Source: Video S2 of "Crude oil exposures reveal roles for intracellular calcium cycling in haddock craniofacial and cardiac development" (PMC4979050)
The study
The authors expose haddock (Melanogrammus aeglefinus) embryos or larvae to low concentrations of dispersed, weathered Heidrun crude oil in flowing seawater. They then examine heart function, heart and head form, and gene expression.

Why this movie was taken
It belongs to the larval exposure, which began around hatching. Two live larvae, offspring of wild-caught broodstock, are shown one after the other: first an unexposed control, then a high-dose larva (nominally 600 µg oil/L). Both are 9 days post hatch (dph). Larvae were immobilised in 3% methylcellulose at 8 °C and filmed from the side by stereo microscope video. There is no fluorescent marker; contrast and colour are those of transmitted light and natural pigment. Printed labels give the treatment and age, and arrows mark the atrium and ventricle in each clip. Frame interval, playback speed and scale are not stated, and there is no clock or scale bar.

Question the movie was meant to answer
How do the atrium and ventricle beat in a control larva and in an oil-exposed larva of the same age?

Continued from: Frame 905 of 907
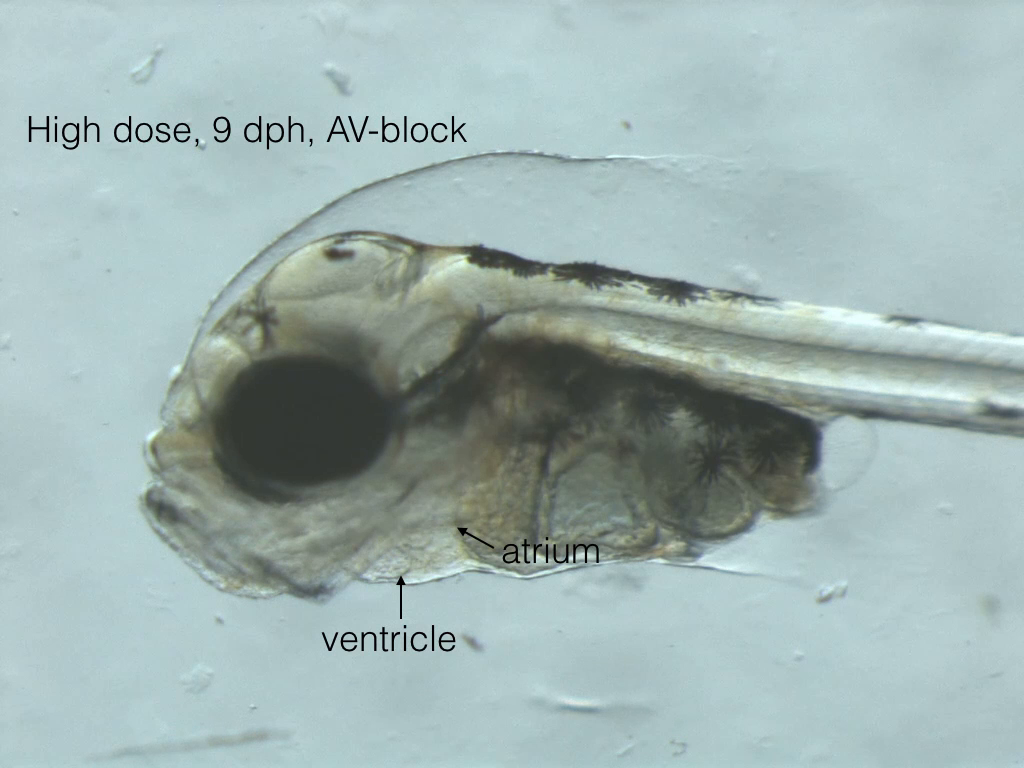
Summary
Each haddock heart is a two-chambered pump: the atrium receives venous blood and fills the ventricle, which drives it toward the gills. In the control (frames 1 to 453), the two chambers alternate one to one, about once every 20 frames. The filled ventricle is broad and coarsely textured (frames 1 and 343), and the contracting one is smaller and smooth (frames 115 and 453). No ventricular beat is skipped.

In the exposed larva (frames 455 to 905), the atrium beats steadily about every 18 frames, but the ventricle usually contracts only every 36. Of about 23 atrial cycles, ten lack a ventricular contraction; three shorter gaps, of 16 to 20 frames (contractions near 664, 716 and 808), are conducted beats in sequence. After a missed beat the next atrial contraction stretches the ventricle further before it contracts. The larva also closes its mouth nearly fully three times. Neither larva shows obvious pericardial oedema. No real times can be given, because the frame interval is unstated.

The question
The control's atrium and ventricle beat one to one. The exposed atrium keeps a regular rhythm while its ventricle skips many beats: incomplete atrioventricular block, mostly two to one. Ventricular contractions keep a similar timing after atrial beats across long and short gaps, which argues against complete block with an independent ventricular pacemaker. The exposed ventricle empties clearly when it contracts, so weak contraction is not the main visible fault. Images update only about every four frames, too coarsely to tell whether the atrioventricular delay lengthens before a dropped beat. If both clips play at the same rate, the exposed atrium is not slower than the control's. With one larva per treatment, the movie alone cannot establish oil as the cause, but partial block in haddock larvae is reported in related work from the same exposures (PMC5302885).

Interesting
First, why are alternate beats lost? Either the ventricle is still refractory when the second impulse arrives, or the junction fails to conduct. A prolonged QT interval gives functional two-to-one block in human fetuses (PMC12711272), and oil reduces the repolarising potassium current in isolated fish heart cells. Phenanthrene, however, shortens the action potential in zebrafish ventricular cells (PMC7829948). In haddock larvae with this block at 9 dph, cardiac excitation-contraction genes were unchanged (PMC5302885), which favours a direct action on existing channels over altered expression. Voltage mapping of atrium, junction and ventricle would separate these; slowing the atrium should restore one-to-one beating if refractoriness is the cause.

Second, the larva lacks obvious oedema around a heart that drops beats. In haddock exposed as larvae, later fluid collects in the peritoneal cavity and dorsal finfold instead (PMC5302885), so the pericardium may be the wrong place to look. Following the same larvae for several days would test this. The slimmer gut and absence of a visible swim bladder are clear or likely in this individual, but poor feeding, delayed development and covering pigment are not separated. The spread, branched gut melanophores could also reflect lighting or hormonal state.

Third, the three mouth closures (near frames 569, 743 and 905) start roughly 160 to 175 frames apart, and the control shows none, only a slight forward push of the jaw. They could be slow ventilation, perhaps linked to poor oxygen delivery, or a response to restraint. Confidence in any cause is low. Longer recordings at controlled oxygen, with jaw and heart traced together, would help.

